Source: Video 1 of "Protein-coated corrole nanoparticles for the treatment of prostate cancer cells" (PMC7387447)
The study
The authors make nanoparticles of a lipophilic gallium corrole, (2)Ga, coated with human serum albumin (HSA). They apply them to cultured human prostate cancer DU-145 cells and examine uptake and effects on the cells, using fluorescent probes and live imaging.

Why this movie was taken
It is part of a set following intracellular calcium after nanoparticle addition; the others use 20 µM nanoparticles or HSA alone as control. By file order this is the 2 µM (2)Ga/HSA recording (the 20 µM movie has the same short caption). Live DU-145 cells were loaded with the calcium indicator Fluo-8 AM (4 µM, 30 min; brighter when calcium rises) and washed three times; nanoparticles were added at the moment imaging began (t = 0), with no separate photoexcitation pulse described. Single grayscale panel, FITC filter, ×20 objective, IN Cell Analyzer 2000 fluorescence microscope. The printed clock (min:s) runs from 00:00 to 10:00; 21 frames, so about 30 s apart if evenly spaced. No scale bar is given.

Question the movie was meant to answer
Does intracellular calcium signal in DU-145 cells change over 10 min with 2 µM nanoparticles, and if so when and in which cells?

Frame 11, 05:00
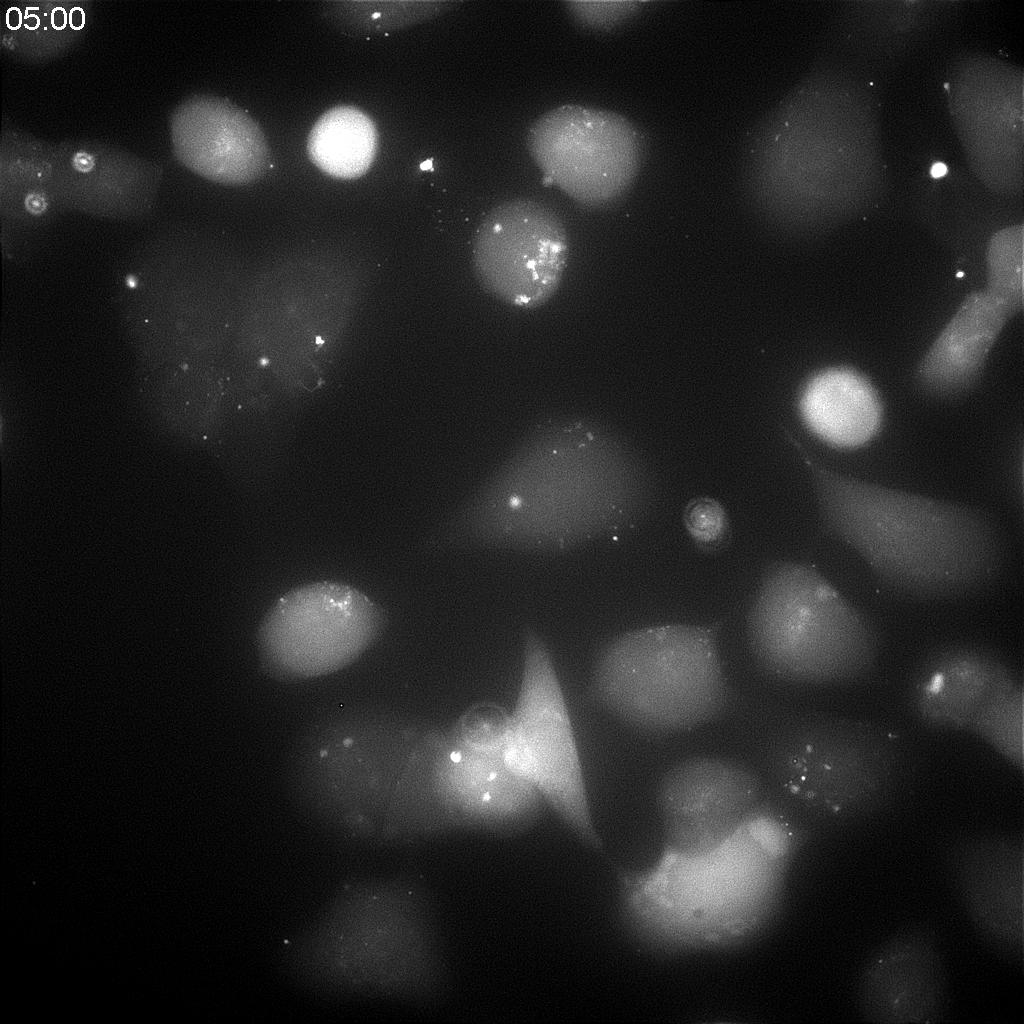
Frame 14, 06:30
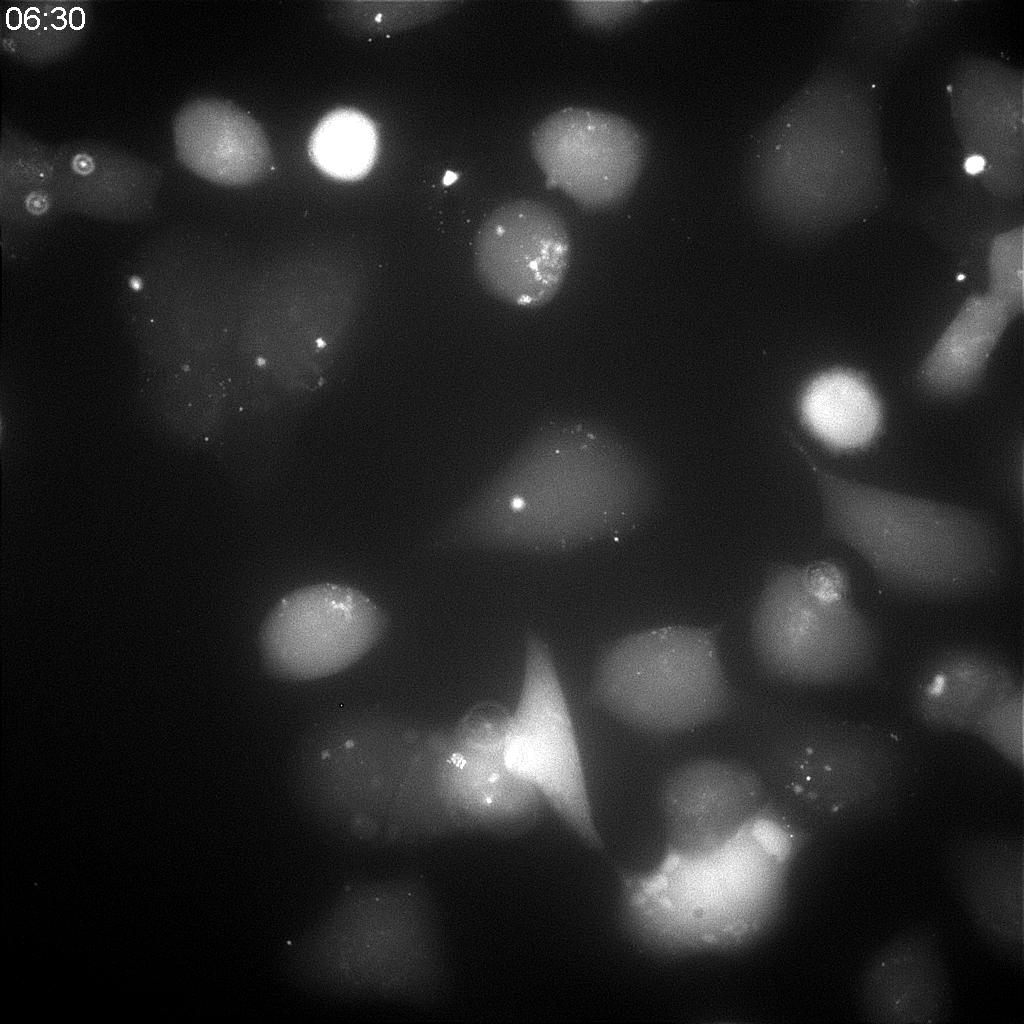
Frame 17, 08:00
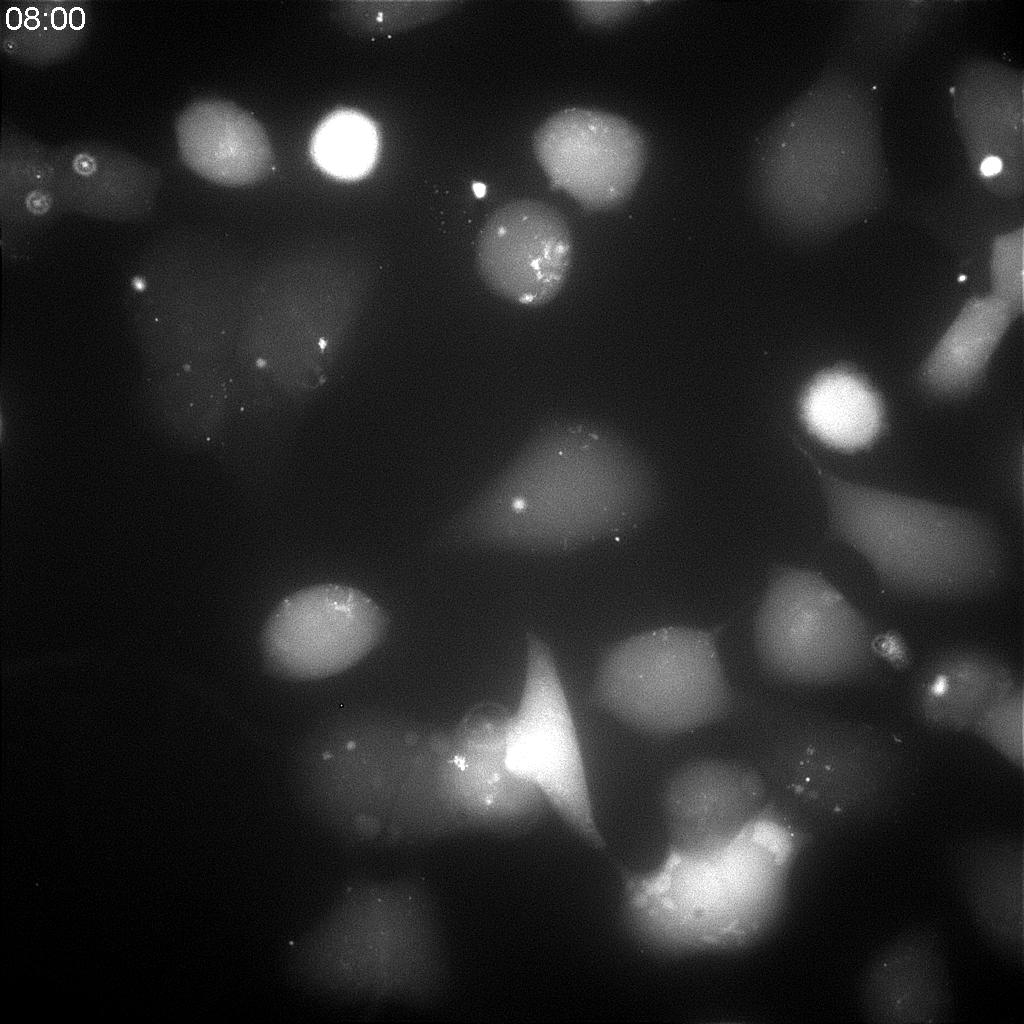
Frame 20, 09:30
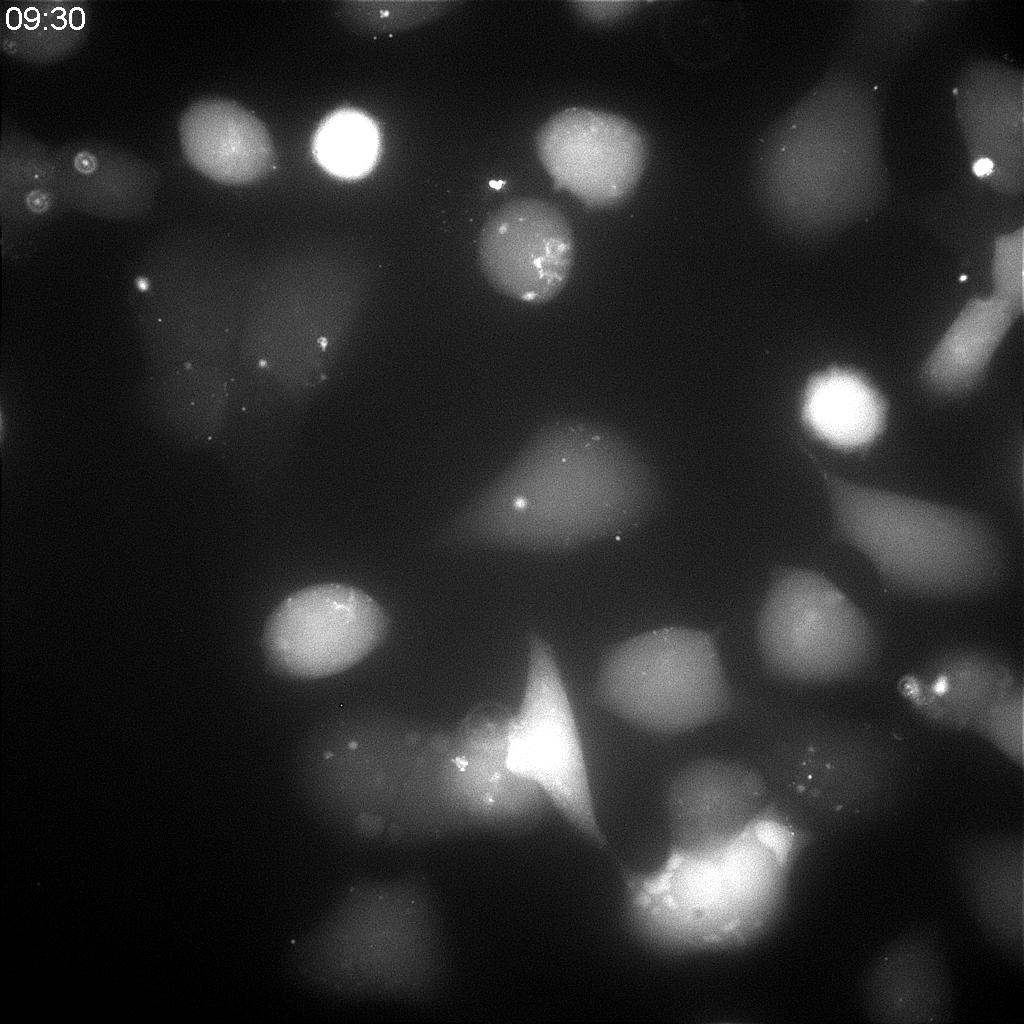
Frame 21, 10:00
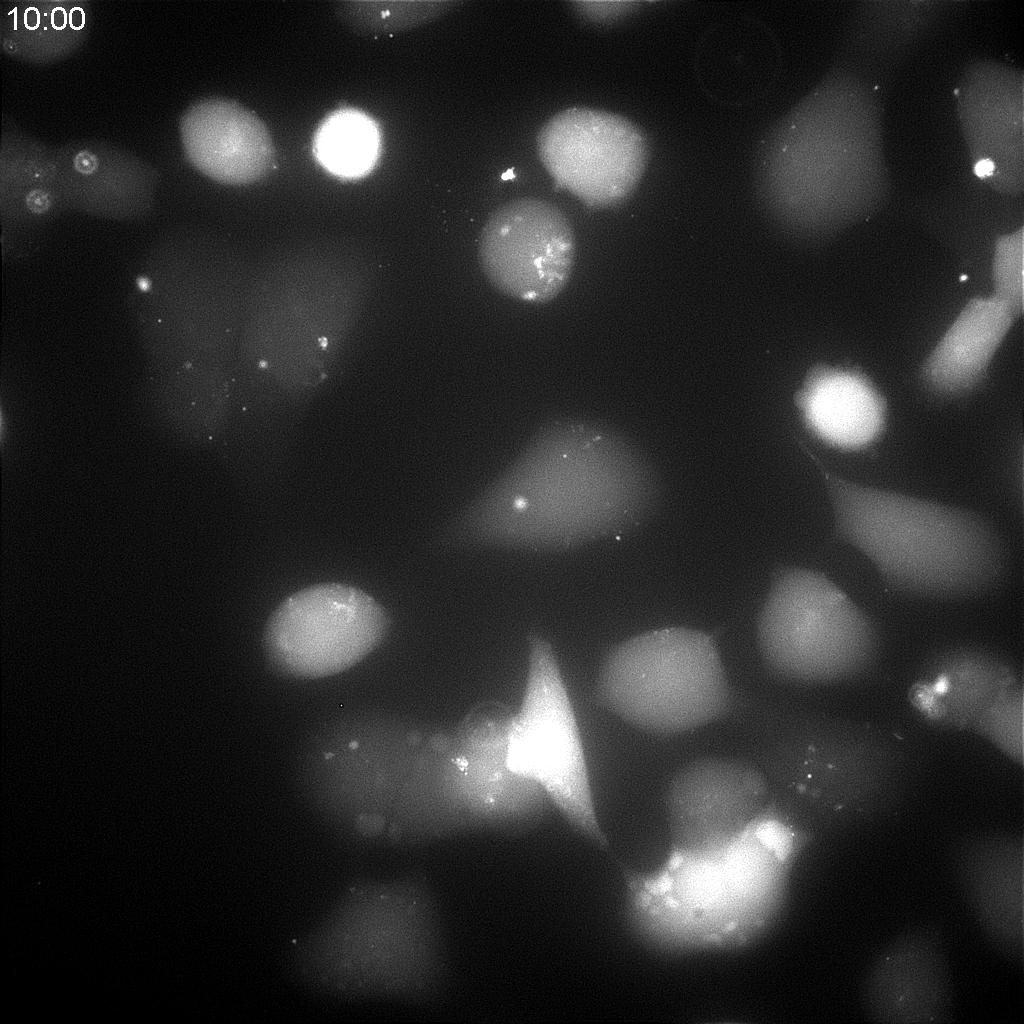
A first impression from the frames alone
Transient marginal knobs begin on a cell while its Fluo-8 signal rises. Seen: knobs appear from 05:30, fade within about 30-60 s and return on other parts of the margin to 10:00, while the body brightens modestly and its core saturates. Known: blebs form where pressure lifts membrane off the actin cortex, and calcium can influence cortex contraction. Inference: a calcium load may be starting bleb cycling in one susceptible cell at 2 µM; injury could instead cause both. The knobs at 10:00 coincide with no new whole-cell rise, so the coupling may be local or absent.

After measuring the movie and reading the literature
One cell starts blebbing as calcium slowly rises
In a field given a low dose of gallium-corrole nanoparticles, one rounded prostate cancer cell out of nine whose outlines could be followed began pushing out and withdrawing small surface bubbles at about five and a half minutes, while calcium dye brightened in most cells, but whether calcium causes the bubbles was not tested.

The causal test is missing: nothing in these movies buffers calcium, blocks myosin, marks death or shows cells before treatment. What can be tested, whether a larger calcium rise predicts blebbing, came out against the idea.

The blebbing itself is real, in one cell. Of nine cells whose outlines could be followed at 2 µM, only the bright rounded target clearly gains moving knobs. Its margin is smooth from 00:30 to 05:00; knobs appear at 05:30, fade within one or two frames and return elsewhere until 10:00. Frame-to-frame outline change doubles from 0.43 to 0.85 px. The cell is essentially unsaturated until 09:00. Frame 1 is at another stage position and its outline is also irregular, so earlier lumps are not excluded.

Calcium dye rises in the target, but all eleven other measured cells also brighten after 05:00, with a median rise of about 22% at 08:30 against 16% in the target. The step at the first knob is shared by three of eleven. Three of three outline-tracked cells with larger rises gain no bleb turnover. Shared timing is all that remains.

At 20 µM calcium surges and at least three cells in the enlarged crop deform afterwards, although one other cell looks lumpy before the surge and one bulge also withdraws. Photoexcitation of this same field gives massive brightening and many blebs. By eye the albumin and free-base corrole fields show no such onset, but these are weak negatives: one of five albumin cells raised its outline change, and my metric failed on the saturated 20 µM cells.

My reading is early particle-linked membrane injury in one rounded cell (about 65%), with a shared lesion slightly favoured over calcium as the driver. Spontaneous blebbing remains a serious rival.

The paper already says that blebbing is visible within minutes in DU-145 cells, marks blebs at 4 h, and plots the slow 2 µM calcium rise; it does not join them in one cell. The nearest opened result elsewhere, silver ions on glioblastoma cells, shows calcium rising before blebs that require external calcium. What is left here is one small example of a known kind.

A by-product: Fig S3A and the photoexcitation movie show this field and appear to continue from the end of this recording (best match frame 21, r = 0.974). Its restarted clock hides about ten minutes of prior exposure, and its first frame already contains the blebbing cell.

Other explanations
1. Membrane injury causes calcium entry and blebs in parallel (about 40%, against about 25% for calcium contributing causally; together the 65%). For: the paper infers membrane destabilisation; rise size does not predict blebbing. Against: nothing here; not testable.
2. Spontaneous blebbing of a loosely attached, mitotic or unhealthy rounded cell (about 30%). For: one cell only; no pre-addition frames; frame 1 ambiguous; one HSA cell also raised its outline change. Against: smooth frames 2-11, onset with the field rise, more blebbing in the 20 µM and photoexcited fields.
3. Imaging light exciting the corrole: a sub-case of treatment. For: light strongly amplifies the effect in the paper. Against: FITC, not CFP, excitation. No unlit comparison, so not separable.
4. Visibility, saturation or focus artefact (about 3%). Against: relative threshold, unsaturated at onset, knobs change angle, and the frame-21 knob is still there in frame 1 of the continuing movie.
5. Drifting debris (about 2%). Debris crosses the field, but knobs grow from the margin at several angles and retract.

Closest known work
Nearest opened: PMC6733836. Silver ions on U251 glioblastoma raise calcium over minutes, blebs follow, calcium-free medium abolishes them, and almost all cells bleb by 10 min. Same: toxic agent, calcium rise and blebs within minutes, 30 s imaging at 20x. Differs: irreversible blebs and a causal test there; transient knobs, one cell and no test here.
PMC7387447 (source, opened): same cells and particle; blebbing within minutes and the calcium rise are reported separately.
PMC7817837 (opened): in DLD1 cells calcium rises in expanding blebs while cell-body calcium stays constant; ionophore exaggerates blebbing. Widefield dye here cannot resolve bleb calcium.
PMC13083957 (abstract only): elevated calcium and CaMKII drive bleb expansion. PMC13186830 (abstract only): silver nanoparticles raise calcium in U251.
Left as new: only that one cell at 2 µM shows short-lived knobs coinciding with a modest field-wide rise.

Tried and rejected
Multi-cell tracker lost cells mid-movie (wrong starting positions), discarded. Log-image registration gave near-zero shifts despite visible drift, probably locked to fixed background; replaced in a check. Fixed-position annulus in a check is drift-contaminated, not used. One crop missed the top rounded cell, redone in a check: faint bumps only. The outline metric failed as a positive control at 20 µM: only 2 cells passed and neither rose (0.71 to 0.65, 1.53 to 1.09 px), because of halo and saturation, so that comparison is visual only. HSA metrics are noisy (late 0.48-1.04 px, clustered, defocused or debris-laden cells); 1 of 5 rose clearly (0.71 to 1.04) and was not inspected separately. In (2)H3, of 7 tracked cells two noisy ones rose (1.95 to 2.51, 1.02 to 1.15); the bright ones stayed at 0.30-0.46. Large lower cell at 2 µM grows stable bright patches from about frames 6-9, before the target's knobs and before the main rise; they may be blebs seen from above but do not cycle.

